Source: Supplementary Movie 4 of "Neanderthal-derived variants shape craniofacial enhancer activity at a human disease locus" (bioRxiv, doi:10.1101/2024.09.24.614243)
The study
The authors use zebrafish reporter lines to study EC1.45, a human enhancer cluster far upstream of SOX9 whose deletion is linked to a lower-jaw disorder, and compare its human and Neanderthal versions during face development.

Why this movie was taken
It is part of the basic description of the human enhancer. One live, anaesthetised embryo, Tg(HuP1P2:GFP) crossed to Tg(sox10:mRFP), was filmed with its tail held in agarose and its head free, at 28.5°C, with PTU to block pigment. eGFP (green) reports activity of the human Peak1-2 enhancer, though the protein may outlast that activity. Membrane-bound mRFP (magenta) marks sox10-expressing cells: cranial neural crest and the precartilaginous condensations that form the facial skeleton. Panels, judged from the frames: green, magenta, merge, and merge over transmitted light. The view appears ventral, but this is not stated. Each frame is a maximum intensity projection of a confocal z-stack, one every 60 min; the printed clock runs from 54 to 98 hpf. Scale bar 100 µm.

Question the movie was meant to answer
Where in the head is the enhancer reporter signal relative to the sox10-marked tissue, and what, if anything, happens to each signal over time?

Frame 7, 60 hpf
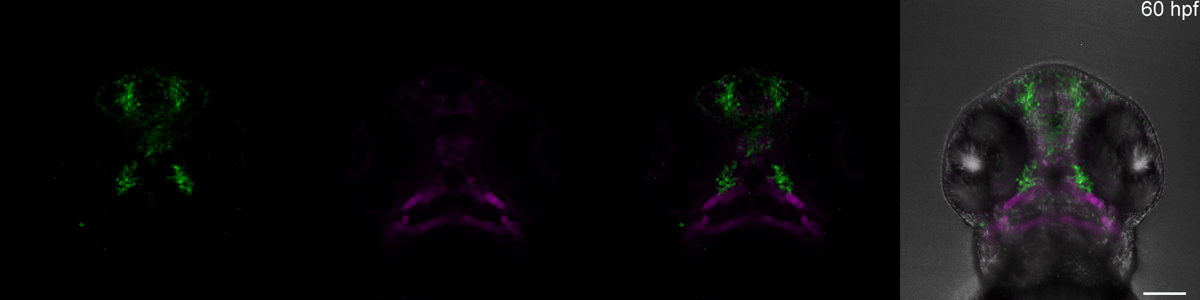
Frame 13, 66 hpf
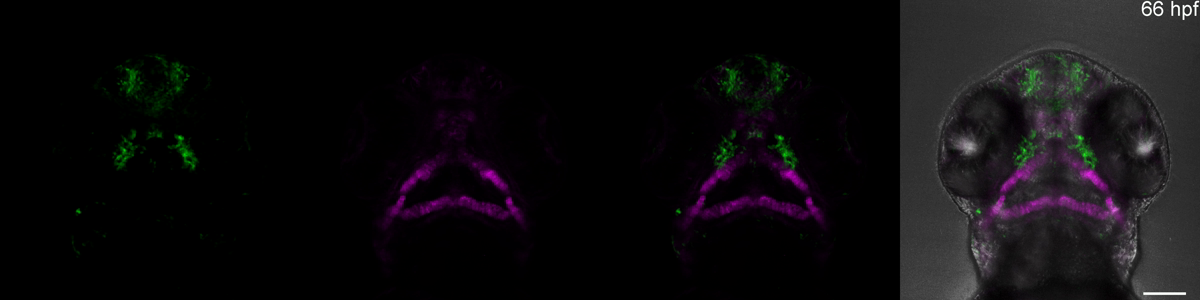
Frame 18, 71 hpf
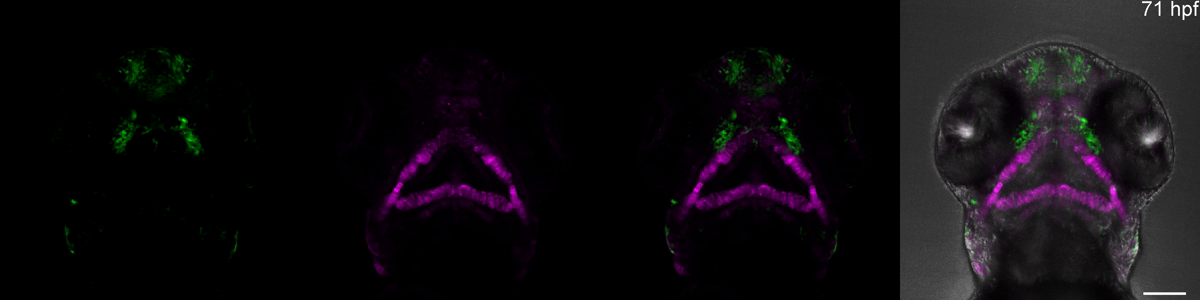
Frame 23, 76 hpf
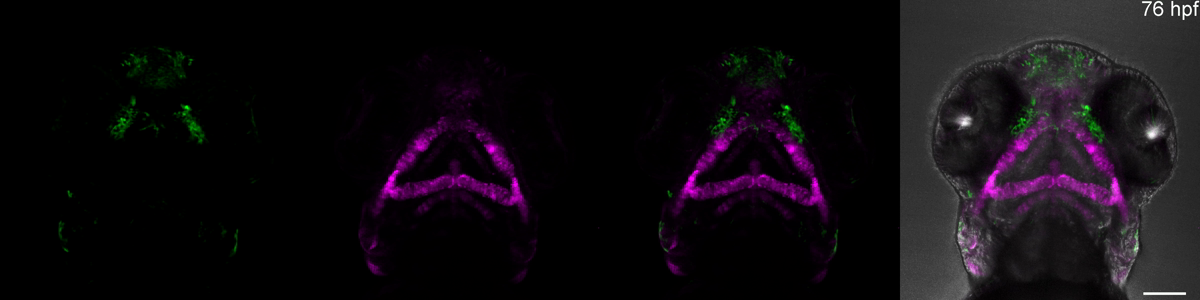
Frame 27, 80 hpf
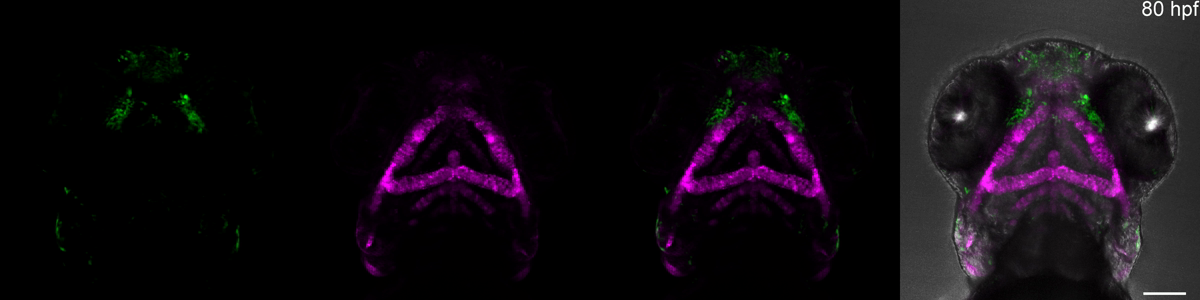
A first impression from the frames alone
Enhancer-positive cells track the jaw rods closely but stay outside them. Frames: strongly sox10-positive rods stay largely GFP-free for nearly 40 h. The clusters advance with them, lengthen along the outer face of Meckel's segments, and stop near the joint swellings. Inference: this is a jaw-associated mesenchyme set apart early, such as perichondrium, ligament or tendon precursors, or future maxilla or dentary osteoblasts, rather than cells feeding the rods. A SOX9 enhancer active beside cartilage could affect jaw shape through signalling or through a reserve population. The alternative is that stable eGFP marks crest that was enhancer-active earlier and was excluded from condensations.

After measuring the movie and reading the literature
Enhancer-marked cells flank, and partly enter, jaw cartilage
In one zebrafish embryo, two bright groups of cells marked by a human SOX9 enhancer sit beside the growing lower-jaw cartilage for about 36 hours, but display clipping hides dim cells, and the authors' own mosaic lineage tracing suggests that some cells of this kind enter the cartilage.

Two groups of enhancer-reporter cells flank the mouth of this one embryo. Do they stay outside the jaw cartilage, and what would that mean? The decisive tests, optical sections over time and lineage tracing in a stable line, cannot be run on this projected movie.

The position is real for bright cells. From 62 hpf, 0-10% of the area of each of the two clusters falls on the segmented sox10 rods. At a fixed mRFP level, overlap is 0.19 at 60 hpf and 0.07 at 98 hpf, while the same mask moved onto the rod scores 0.72-0.89 from 62 hpf, so the test could have found overlap. Before 60 hpf the control is weak, so the start of separation cannot be timed. At the faintest mRFP level, a quarter of the cluster signal still overlaps at the end. The clusters stay 51-69 µm from the joint swelling as the jaw extends, although the gap behind the right cluster widens to about 32 µm. They lengthen from 55 to 110 µm by about 72 hpf and then stop; displayed GFP then falls by about a third.

The conclusion drawn from it does not hold. GFP display is clipped, with 90-94% of pixels at zero, so dim cells inside the rods would be invisible. At 2 dpf on another microscope, Movie 1 and Supplementary Figure 5A show dim GFP cells in or over Meckel's condensation. The authors also used the enhancer to drive Cre: labelled cells lie within Meckel's cartilage in two of three pictured embryos. This is the result the first reader named as refuting. It is not watertight: the embryos are mosaic, spurious recombination is acknowledged, and in the third, Movie 6, I see one dim cell at the rod edge.

The best reading is a first-arch progenitor field. Some cells join the condensation, and the enhancer then turns off, as it does in human cranial chondrocytes. The shutdown in fish, the share that enters and the link to these exact clusters are untested. What the lateral cells become is unknown; thin labelled cells along the outer rod face in one embryo fit perichondrium or connective tissue, by inference.

The observation is already reported. The text describes lateral, slightly dorsal adjacency and extension into the joint, and uses this movie to say the population is the same from 2 to 4 dpf (Figure 2). The published version reports the pattern in four founder lines. Mouse limb cells around condensations can give both chondrocytes and perichondrium. Only one-embryo measurements are added. Interest is low.

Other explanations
(1) Set-aside perichondrium, ligament, tendon or dermal-bone precursors that never feed the rods (the reader's view): about 15% as an exclusive fate; about 50% that the lateral remainder includes such fates. For: flank position in 2 of 2 clusters; thin labelled cells along the outer rod face in 1 lineage embryo, Supp Fig 4Bii (my reading). Against: labelled cells in the rod in 2 of 3 pictured embryos; no scxa, sp7, runx2 or perichondrial marker seen for these cells in the material I read.
(2) Stable eGFP in crest that was active early and then excluded: about 10% as the whole explanation. Rise to frame 19 then decline is compatible with persistence, but bleaching, depth and growth were not separated.
(3) Display artefact: exclusion of bright GFP is real (control 0.72-0.89 from frame 9), but absence of dim GFP cannot be claimed.
(4) Maxillary/oral mesenchyme at another depth, projected beside Meckel's: compatible with 'slightly dorsal' and Fig 4G; about 40% as a component, not exclusive of the best explanation.

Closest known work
Nearest: PMC12669974 (opened, passages; published version of this paper): same adjacency and same use of the time-lapse, four founder lines, 96% of eGFP cells sox9a-positive (n=3 embryos), and lineage contribution to Meckel's. Left as new: only the one-embryo measurements (length plateau, overlap, distance to joint).
PMC7655526 (opened, passages): EC1.45 active in human cranial neural crest, decommissioned in chondrocytes; no zebrafish jaw time course in the passages read.
PMC10267520 (opened, passages): mouse limb Hes1+ cells around condensations give chondrocytes and perichondrium; same principle, other tissue, species and marker.
PMC12912267 (opened, passages): zebrafish facial ligament, periligament and perichondrium enhancers at 5-8 dpf; possible fate for lateral cells; EC1.45 not mentioned in the passages read.
PMC5739505 and PMC10445799 (search results only, not opened): zebrafish jaw tendon and enthesis cells, possible fates.

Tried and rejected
Panel misregistration: zero shift best. Saturation: at most 4 GFP and 64 mRFP pixels in frames checked. Dim GFP inside rods: mean 0.65-1.35 grey levels at Meckel level against 0.0-0.3 elsewhere in the rods, but that strip touches the cluster and the display is clipped, so rejected as evidence either way. Otsu overlap in frames 1-5 (0.55-0.99) rejected as proof of co-expression: threshold only 9-13 in a projection. Timing the separation at 57-62 hpf: rejected, control weak early. 'Lengthens throughout': rejected, plateau after about frame 19.

